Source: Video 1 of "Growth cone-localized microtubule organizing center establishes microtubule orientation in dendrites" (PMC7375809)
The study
The authors film the PVD sensory neuron in living, levamisole-immobilised C. elegans larvae while its first neurites grow out, and ask how microtubule orientation is set up in the dendrite.

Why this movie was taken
It is part of the basic description of wild-type neurons, during outgrowth of the primary anterior dendrite (L2 larva). EBP-2, a protein that tracks growing microtubule plus ends, is tagged with GFP at its own gene, so moving spots (comets) report growing plus ends; tissues around PVD may also show signal. Large bright spots outside PVD can be unrelated gut granules. Greyscale, spinning-disk, 100x objective. Top panel: the recording. Bottom panel: an annotated copy of the first frame whose clock stays at zero, with PVD outlined (dashed) and soma, dendrite and axon labelled; an arrowhead marks a site chosen by the authors. Anterior is to the left, soma at right. 300 frames, about 0.22 s apart by the printed clock, about 65 s in all. Scale bar length not stated for the movie.

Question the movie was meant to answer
Where in the outgrowing anterior dendrite do EBP-2 comets arise, and in which direction do they travel in its different parts?

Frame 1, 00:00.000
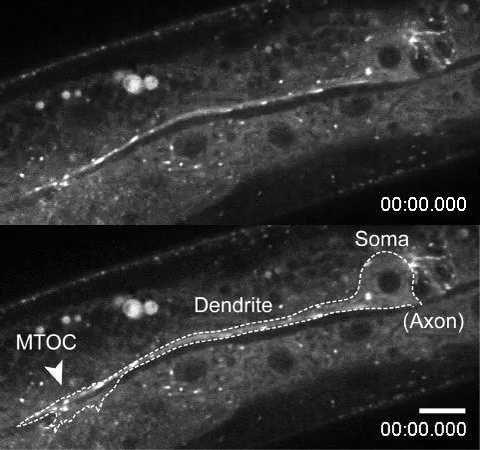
PVD is a mechanosensory and nociceptive neuron, here an L2 cell extending its primary anterior dendrite along the body wall from a soma that also gives rise to an axon. Its microtubules are tracks for motor-driven transport, so their polarity decides which cargo reaches which neurite. In other work, the mature anterior dendrite holds minus-end-out microtubules, with plus ends facing the soma, while the axon is plus-end-out [PMC9714909]. PVD neurites have no centrosome at their tip to explain this, so the question is where new microtubules start as the dendrite grows. EBP-2 binds the freshly added, GTP-rich end of a polymerising microtubule and falls off behind it, so each comet marks a growing plus end, and its direction will give polarity.

Microtubules are already growing along much of the dendrite: elongated EBP-2 spots line the shaft, and several crowd together in the distal segment at the site the authors label MTOC, behind the tip. That crowding would fit local nucleation, but also plus ends arriving or stalling there; one frame cannot separate these or give direction. The irregular fringe just below the distal shaft lies inside the authors' outline, so growing ends there probably belong to PVD too. Spots farther below and the radiating array behind the soma lie in neighbouring cells, and the large round bodies are probably gut granules.

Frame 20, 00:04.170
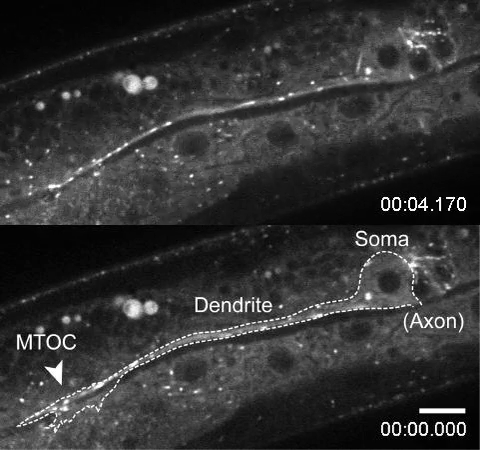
Microtubules polymerise in both directions: mainly toward the soma in the shaft and toward the tip beyond the MTOC. In the shaft, an EBP-2 comet climbs from the distal side of the bend into it, leading a beaded row that reaches back toward the MTOC. That is the minus-end-out polarity known from mature dendrites, already present during outgrowth. In the tip segment, a comet ahead of the MTOC cluster moves steadily tipward, so microtubules there are plus-end-out, and the cluster itself stretches the same way.

The cluster persists while spots around it rearrange. Because EBP-2 turns over within seconds, the site must keep gaining or retaining growing ends. A local source would send ends to both sides, but I cannot yet see one being born.

The proximal shaft is mixed. A comet appears there after about 1.5 s and grows away from the soma, against the main array, while a comet at the dendrite base slides into the soma and fades. Another comet descends the soma's anterior margin toward the dendrite base, keeping to the PVD outline; it could still belong to a cell pressed against it. The round spot beside it stays put, so it is not a growing end.

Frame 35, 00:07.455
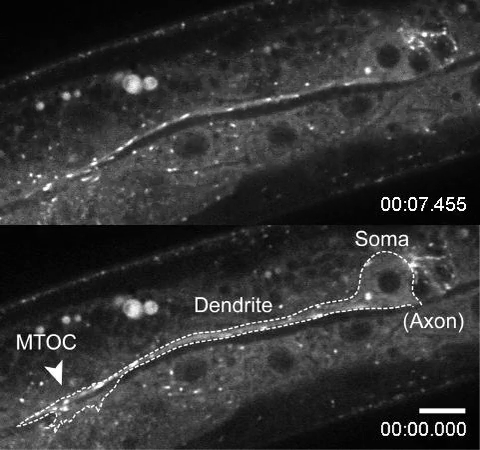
A plus end from the PVD soma turns into the dendrite. The EBP-2 comet on the anterior margin reaches the dendrite base at about 5.9 s, rounds the corner without stopping and is still advancing along the proximal shaft. This smooth turn favours a PVD microtubule over one in a neighbouring cell, and makes it plus-end-out, opposite to the main array. The tipward comet already in the proximal shaft also passes a somaward comet and keeps going, so microtubules of both polarities lie side by side here.

The main flow is still somaward. The leading comet from the last interval rounds the bend, and a comet farther along the shaft advances by a similar distance, so minus-end-out polarity extends well proximal of the MTOC.

Distally, the bright cluster slides tipward as an elongated comet, while the comet ahead of it fades near the tip. The cluster's shift is therefore plus-end growth, with one tip-directed end replacing another. In the fringe below the shaft, comets move both ways, some toward the shaft and soma and one toward the tip. A source near the MTOC would explain growth in both directions, but no birth is resolved.

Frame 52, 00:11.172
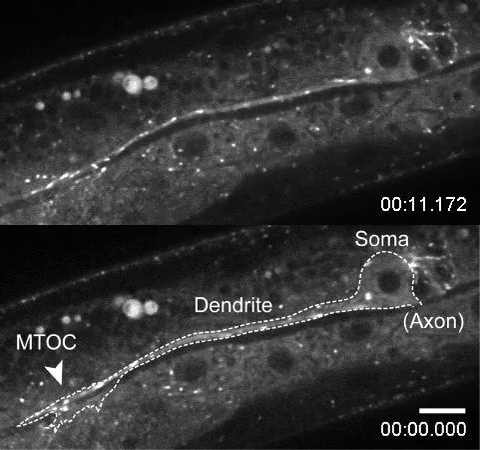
A somaward plus end separates from the MTOC while its neighbours grow tipward. At about 8 s the bright, tip-directed EBP-2 cluster stretches and divides: one comet carries on toward the tip, the other moves off toward the soma and is soon well clear. Opposite growth from one spot is what a nucleation site would give, but an existing end hidden in the cluster could emerge the same way.

Near the soma, the plus-end-out comet that came from the soma margin advances until about 9 s, then stops and fades where it meets somaward growth. Two EBP-2 comets, one close behind the other, then move from that meeting point toward the cell body as an elongated pair, so minus-end-out polarity reaches almost to the dendrite base. The front one becomes visible only there; it may be an end passing the other comet or a new start. The earlier tipward comet in the proximal shaft meets a second somaward comet and continues slowly away from the soma, so reversed microtubules are a persistent minority here.

Around the bend, new comets probably replace those that move on, because signal stays there while individual spots change. In the fringe, fewer elongated spots remain.

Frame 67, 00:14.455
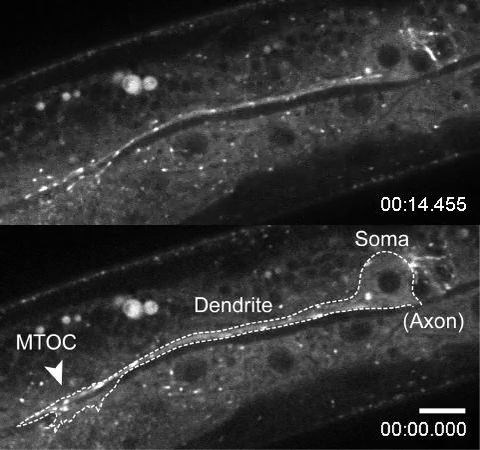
Microtubules from the proximal dendrite now grow into the PVD cell body. The front EBP-2 comet of the pair near the dendrite base moves past the stationary round spot and into the lower soma, leaving a trailing comet at the dendrite mouth. So minus-end-out microtubules do not all stop at the dendrite base: at least one extends its plus end into the soma, where it could give dynein, a minus-end-directed motor, a continuous track from the soma into the dendrite.

The distal dendrite sorts its growing ends by direction. Beyond the MTOC, two successive comets move tipward, the first nearing the tip, at roughly half the speed of comets in the shaft; these are plus-end-out microtubules. On the other side, the comet that separated from the MTOC keeps moving somaward along the distal shaft. The MTOC cluster has loosened because ends leave it both ways.

A row of spots links the shaft to the fringe below it, and the leading ones move somaward and merge into the shaft. The fringe therefore feeds some minus-end-out growth into the dendrite, although other ends there hold still or move tipward.

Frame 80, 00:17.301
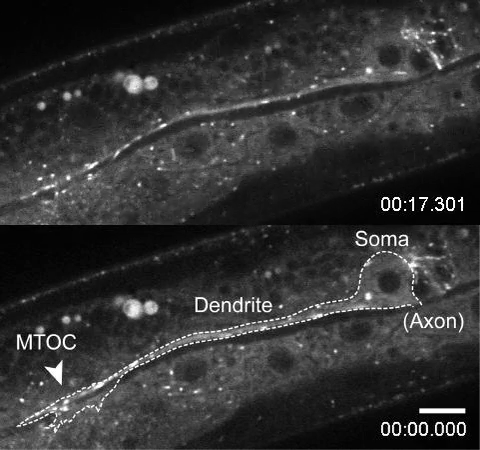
A minus-end-out microtubule keeps growing across the PVD cell body toward the axon side. Its EBP-2 comet moves steadily past the underside of the nucleus and nears the soma's posterior edge. It has not entered the axon. The trailing comet advances only to beneath the stationary round spot and fades, so its microtubule probably stopped growing at the dendrite mouth, though it may have left focus. Two microtubules in one bundle can thus end growth at different places.

In the distal dendrite, a plus-end-out comet fades at the tip as expected when such an end runs out of neurite, while another follows behind it, so tip-directed growth is renewed rather than ending.

On the soma side of the MTOC, the comet that separated from the MTOC at about 8 s reaches the place where the fringe joins the shaft, having crossed the distal shaft in about eight seconds. It merges there with weaker spots into a bright group. So this group forms at least partly by arrival of an MTOC-derived end; local starts could add to it. Elongated comets line the shaft from there to the bend.

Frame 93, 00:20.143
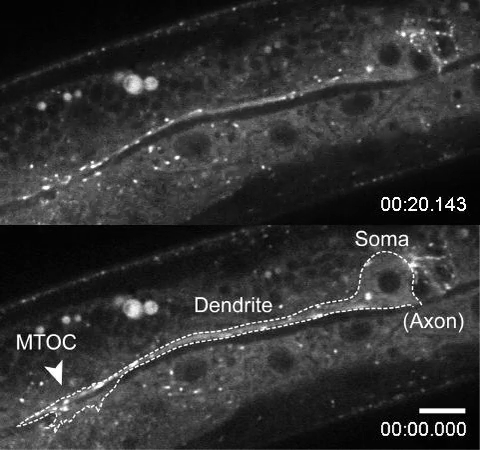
The minus-end-out microtubule that crossed the PVD cell body stops growing before reaching the axon. Its EBP-2 comet slows near the soma's posterior edge, dims over about a second and a half and disappears there. Fading in place suggests loss of the GTP-rich end, through a pause or catastrophe, although drift out of focus is possible. EBP-2 cannot show whether the microtubule then shrank.

Another plus end already follows it: an elongated comet in the proximal dendrite advances toward the soma, while a further one moves up to and just past the bend. Successive microtubules therefore grow with the same orientation, renewing the minus-end-out array even as individual ends stop.

Where the fringe meets the shaft, the bright group comes apart in both directions: one comet leaves tipward, another somaward, and a bright remainder stays in place. Oppositely growing ends passing through one another would look like this, but so would a second site of growth proximal to the marked MTOC; the merged group hides which. Beyond the MTOC, the next plus-end-out comet nears the tip, and more growing ends remain behind it, so tip-directed growth continues. No birth is resolved.

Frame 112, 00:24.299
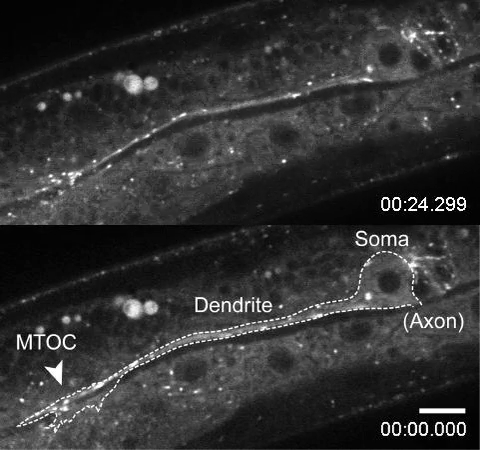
A new plus end starts growing at the mouth of the PVD dendrite. At about 23 s an EBP-2 comet appears within one frame beneath the stationary round spot, clearly ahead of the comet arriving from the proximal shaft, and lengthens toward the soma. Its sudden onset in a previously dim stretch points to local nucleation or rescue of a stalled microtubule, although entry from another focal plane is possible. The shaft comet creeps up behind it. A more distal comet advances steadily somaward, keeping the array supplied.

In the distal dendrite, comets converge into a dense cluster on the soma side of the marked MTOC. Two rows of EBP-2 comets stream tipward into it from where the fringe joins the shaft, while others come somaward from the MTOC. This crowding therefore need not mean fresh nucleation: arrival of plus ends from both sides accounts for much of it. It also shows tip-directed growth beginning well proximal of the MTOC, so the zone of mixed polarity is broad rather than one point. In the tip segment, the outermost comet slows and dims at the tip while others follow it.

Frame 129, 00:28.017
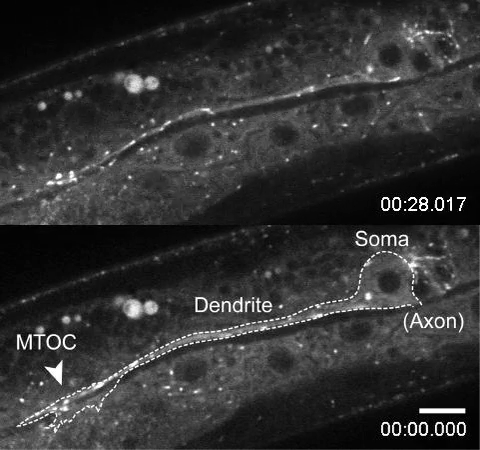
The microtubule that began at the dendrite mouth now grows across the PVD cell body along much the same path as the first. Its long EBP-2 comet advances steadily to beneath the nucleus and toward the axon side. The shared route suggests that growth is guided, perhaps by an existing bundle or the narrow lower cytoplasm. The shaft comet that had come up behind it fades at the dendrite mouth, so this microtubule does not follow into the soma.

Farther out, a comet in the proximal shaft hardly advances for about two seconds, then moves somaward. Overlapping comets prevent a firm reading of that hesitation. Another comet passes the bend, so the supply of somaward ends continues.

The dense cluster near the MTOC moves tipward as it resolves into fewer, bright EBP-2 spots, so most of its ends are plus-end-out and growing past the marked site; a few comets leave it toward the soma. The shifting crowd thus reflects growth direction as well as any local source. In the tip segment, a dimmer comet also creeps tipward, so plus-end-out growth continues there.

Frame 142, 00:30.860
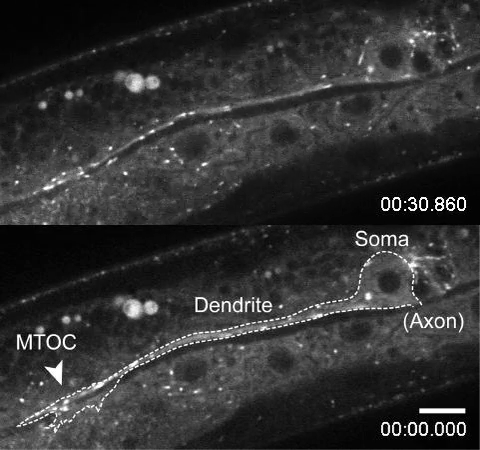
The second microtubule to cross the PVD cell body also slows before the axon. Its EBP-2 comet passes the nucleus, creeps along the posterior soma and shrinks there, as the first did. Two slow-downs in nearly the same place suggest a local limit, such as cortex or a crowded axon entrance, although two events could coincide and focal drift remains possible.

A third wave follows: a comet in the proximal shaft advances steadily toward the soma, this time without hesitating, so crowding there is not a constant barrier. Another passes the bend, and a new one approaches it.

Around the MTOC, the bright ends lengthen into streaks that keep moving tipward, leaving the soma side of the site thinner. A few comets move the other way into the adjoining shaft. Growth on the two sides therefore still diverges, with plus-end-out ends dominating the distal segment, but neither stream can be traced to a birth.

Another comet descends the soma's anterior margin toward the dendrite base, repeating the early event. Because that earlier comet turned into the dendrite, this one probably also belongs to PVD.

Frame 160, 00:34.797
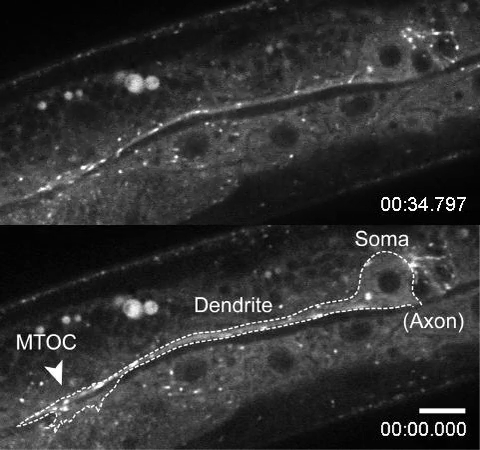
A microtubule along the anterior margin of the PVD soma grows down to the dendrite mouth. Its EBP-2 comet curves toward the dendrite along the outlined cell border and slows at the base, starting to turn in. As with the earlier margin comet, this is a plus end leaving the soma, so it would be plus-end-out in the dendrite.

In the proximal shaft another plus end already grows that way: a bright comet appears at about 32 s and moves steadily away from the soma. The third somaward wave, by contrast, fails early: its comet slows in the proximal shaft and dims without crossing the cell body. Minus-end-out growth can therefore end before the soma, and this stretch again holds both polarities. The second soma-crossing comet is lost at the posterior edge.

New comets still occupy the bend. Distally, one group of growing ends continues tipward past the MTOC. Where the fringe joins the shaft, tipward and somaward comets meet and overlap in a second group, so crowding there arises from crossing ends and need not mark a source. No birth is resolved.

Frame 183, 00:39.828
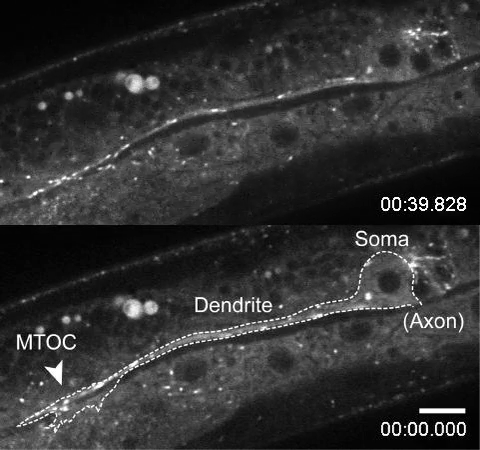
A plus end in the proximal dendrite keeps growing away from the soma, against the main array. Its EBP-2 comet shifts steadily toward the bend throughout the interval, inside the outlined shaft, so a minority of shaft microtubules is plus-end-out, perhaps seeded from the soma side.

At the dendrite mouth, the comet from the soma's anterior margin pushes a short way into the shaft, meets somaward comets and fades at about 38 s. One of these somaward comets reaches the soma base and fades; another, which appeared in the proximal shaft, advances behind it, and together they make a long, bright streak. Ends of both polarities thus overlap here, but the somaward one survives. None has yet crossed the cell body.

The bend still sends a comet slowly somaward, so minus-end-out growth continues. Distally, a beaded row of comets refills the shaft between MTOC and bend, while successive comets leave the front of the cluster and move nearly to the tip. Growing ends spreading both ways from the MTOC region best fit a local source with opposite polarities on its two sides, although no birth is resolved.

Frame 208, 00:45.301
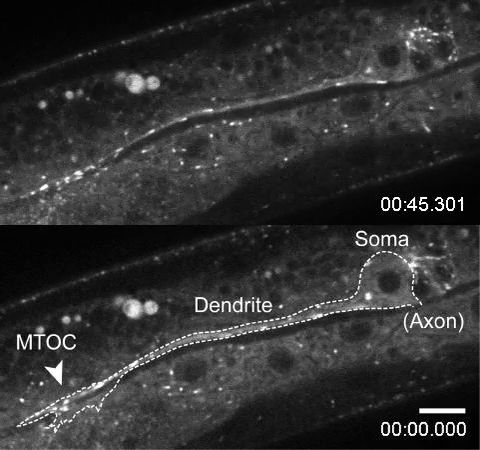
The plus end held up at the dendrite mouth grows on into the PVD cell body. Its long EBP-2 streak inches forward, then slides past the stationary round spot to beneath the nucleus. It continues the somaward comet that appeared in the proximal shaft a few seconds earlier, so this is a minus-end-out microtubule.

Opposite growth starts from the same place: at about 41 s a comet separates from the streak and moves from the dendrite mouth into the proximal shaft, away from the soma, through the rest of the interval. The earlier tipward comet is lost nearer the bend at about 43 s. Plus-end-out microtubules thus repeatedly occupy the proximal dendrite but do not get far. At the same time a comet starts at the posterior corner of the soma and climbs its posterior margin, so plus ends can grow along the cortex there.

At the bend, the clearest comet moves somaward at a constant pace, with another behind it, so the array is still being renewed from the distal side.

Near the MTOC, growing ends gather into bright groups on either side of the marked site. The outermost tip dims, but comets behind it still creep tipward, so plus-end-out growth goes on.

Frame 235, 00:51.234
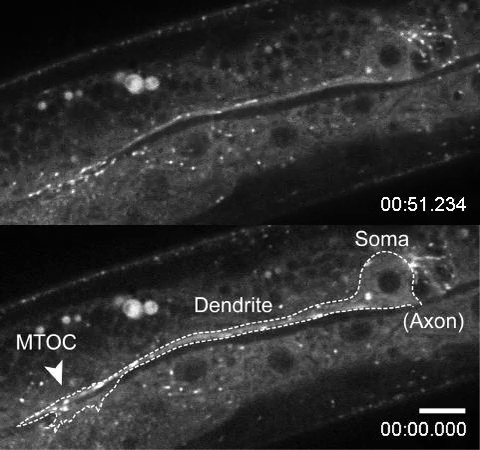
Minus-end-out microtubules from the distal dendrite grow toward the soma as an orderly train. EBP-2 comets between the MTOC region and the far side of the bend advance steadily, keeping roughly even spacing. The rearmost starts just somaward of the crowded distal segment and pulls clear of it, which points to an origin there, although its birth is not visible; it fades as it approaches the bend.

The third microtubule crossing the PVD soma grows past the nucleus, slows, and its comet is lost near the posterior edge. This third ending there makes coincidence less likely and a local limit on growth more likely. The plus-end-out comet that left the dendrite mouth slows in the proximal shaft and fades, leaving most of this stretch with few growing ends. Reversed growth again ends within a short distance of the soma.

On the other side of the MTOC, a bright comet moves steadily from near the marked site almost to the tip, so plus-end-out growth there is plain. Growing ends still crowd around the MTOC in roughly parallel rows that include the fringe, and fringe comets move somaward into the shaft. The distal dendrite thus sends ends in both directions.

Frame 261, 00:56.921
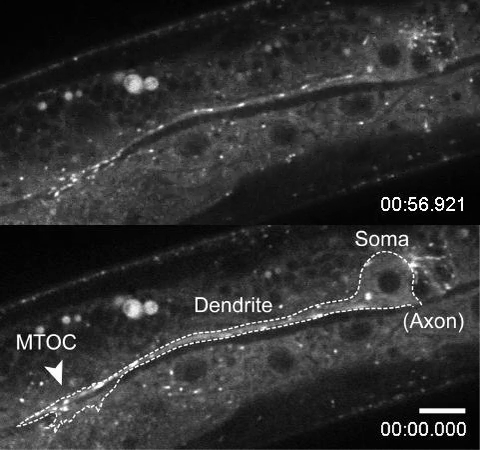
New plus ends start growing inside the proximal shaft, which held few EBP-2 comets a moment ago. A spot there stays put for about a second, brightens, and at about 53 s divides: one comet moves steadily somaward while another moves slowly away from the soma. Opposite growth from one spot suggests local nucleation or regrowth from a retained site, though two overlapping ends could separate like this, and the slower one runs close to the shaft's upper border, where a neighbour is possible. Another short-lived comet farther out also moves away from the soma, so the plus-end-out minority recurs. A further comet flares at the soma base and fades.

Farther out, the train advances past the bend with its spacing kept, and a new comet appears behind it at the bend, so minus-end-out growth remains the main flow along the shaft but need not all begin at the MTOC.

Beyond the MTOC, the tipward comet approaches the tip and dims there, as plus-end-out growth has ended before. Growing ends still crowd near the MTOC, where some comets run tipward into the site from its soma side, though no birth is resolved.

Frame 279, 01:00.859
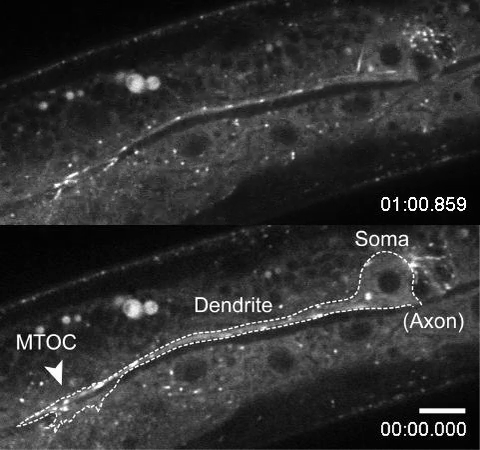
A microtubule that began in the proximal shaft now grows across the PVD cell body, the fourth crossing. Its long EBP-2 comet reaches the dendrite mouth, dims for about a second as it meets the stationary round spot, then advances under the nucleus, provided this is the same plus end. It has not reached the posterior zone where the earlier three stopped. The slow comet moving away from the soma continues to about 58 s, then is lost where a somaward comet from the distal side passes it. Once more, reversed growth in this stretch is short.

Another comet grows down the soma's anterior margin toward the dendrite base and lengthens, the third use of this path; it has not yet turned into the shaft.

Distally, the train moves on somaward, and the shaft between the MTOC and bend thins. Over the same seconds, growing ends gather at the MTOC into a bright cluster of diverging streaks while the tip stays dim. Comets reach the cluster from its soma side and from the tip side, so arriving ends contribute to the brightening. Renewed growth there is also possible, but the images do not separate the two and no birth is resolved.

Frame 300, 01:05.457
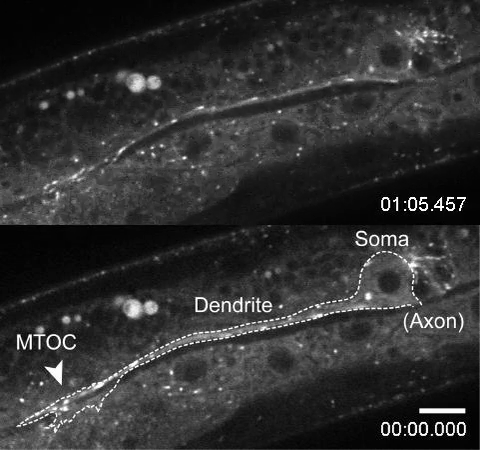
A new plus end starts at the mouth of the PVD dendrite and grows toward the axon side. At about 61 s an EBP-2 spot appears in a dim stretch below the descending margin comet, still separated from it, and lengthens along the soma's underside, without clearly entering the axon. It starts almost where the second soma-crossing comet did, so this place repeatedly gives rise to growth, by nucleation or rescue. The margin comet then reaches the base beside it, making an L-shaped signal, but turns the other way, toward the dendrite, and fades after a short distance. The margin path thus again delivers a plus-end-out microtubule that hardly enters the dendrite.

The fourth microtubule to cross the soma does not stop where the first three were lost. Its comet passes the nucleus, then curves up along the posterior margin and is still visible there. The plus end is probably deflected along the cortex, so earlier disappearances may partly reflect growth out of focus.

Distally, the MTOC cluster spreads into a beaded row as one front moves tipward and another comet somaward. Overall, comets run tipward beyond the MTOC, somaward along the shaft, and both ways between and near the soma, although no birth at the MTOC was resolved.

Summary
In an outgrowing PVD dendrite, microtubules polymerise continuously, and EBP-2 comets mark their growing plus ends. From the MTOC side to the bend and beyond, nearly all shaft comets move toward the soma, so this young dendrite is already predominantly minus-end-out, as in mature ones. Beyond the MTOC, comets move the other way, toward the tip, one after another (2–7, 7–20, 33–43, 44–57 s), at roughly half the shaft speed and fading near the tip: these are short plus-end-out microtubules. Between the two lies a broad zone where both directions mix and ends crowd, partly by converging (24, 61 s). At about 8 s a somaward comet separates from the tip-directed MTOC cluster and can be followed out of the distal segment. Near the soma, a plus-end-out minority recurs: comets enter from the soma margin (6–9, 35–38 s), leave the dendrite mouth (41–50 s) or run in the proximal shaft (2–14, 32–43, 52–58 s), and all are short-lived. Four comets cross the soma (14–20, 24–32, 42–51, 58–65 s); the second began at the dendrite mouth. The minus-end-out array would let dynein carry cargo from soma into dendrite.

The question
The movie answers direction clearly and origin partly. Beyond the MTOC, comets travel tipward throughout; from the distal shaft past the bend, they travel almost only somaward; near the soma, somaward growth prevails with a plus-end-out minority. This divergence places the main source in the distal segment, as does the comet that left the MTOC cluster at 8 s. The marked site is not the only place where growth starts: some tipward comets begin farther proximal, where the fringe joins the shaft (18–24 s), and comets start abruptly at the dendrite mouth (23, 61 s) and in the proximal shaft (53 s). Crowding hides births at the MTOC, so nucleation there cannot be separated from regrowth or passing ends. Other work on developing PVD also reports a distal MTOC that generates minus-end-out microtubules and short ones growing to the tip [PMC9714909].

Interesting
1. The first three soma-crossing comets are lost near the posterior edge, but the fourth curves up that margin (65 s), as does a comet starting at the posterior corner (41–45 s). The axon entrance may deflect plus ends that come from the dendrite side. Confidence is moderate, because focal drift could hide continued growth. Fast volumetric imaging with PVD-specific EBP-2 and a membrane marker would test it.

2. Comets repeatedly grow down the soma's anterior margin and turn into the dendrite, then stop within a short distance, often where they meet somaward comets (6–9, 35–38, 61–64 s). A somatic source may send plus ends that the dendrite does not keep; in fly neurons, plus ends that reach a dendrite do not readily enter [PMC7394546]. Confidence is moderate for entry and low for cause. Cutting the dendrite to remove somaward comets would show whether margin comets then travel farther.

3. Comets appear within one frame at almost the same place at the dendrite mouth (23, 61 s), and a spot in the proximal shaft divides into oppositely moving comets (53 s). Stalled microtubules may be rescued there, or new ones nucleated. Confidence is moderate for local onset and low for mechanism. Two-colour tubulin and EBP-2 imaging, with PVD-specific γ-tubulin depletion, could separate these.

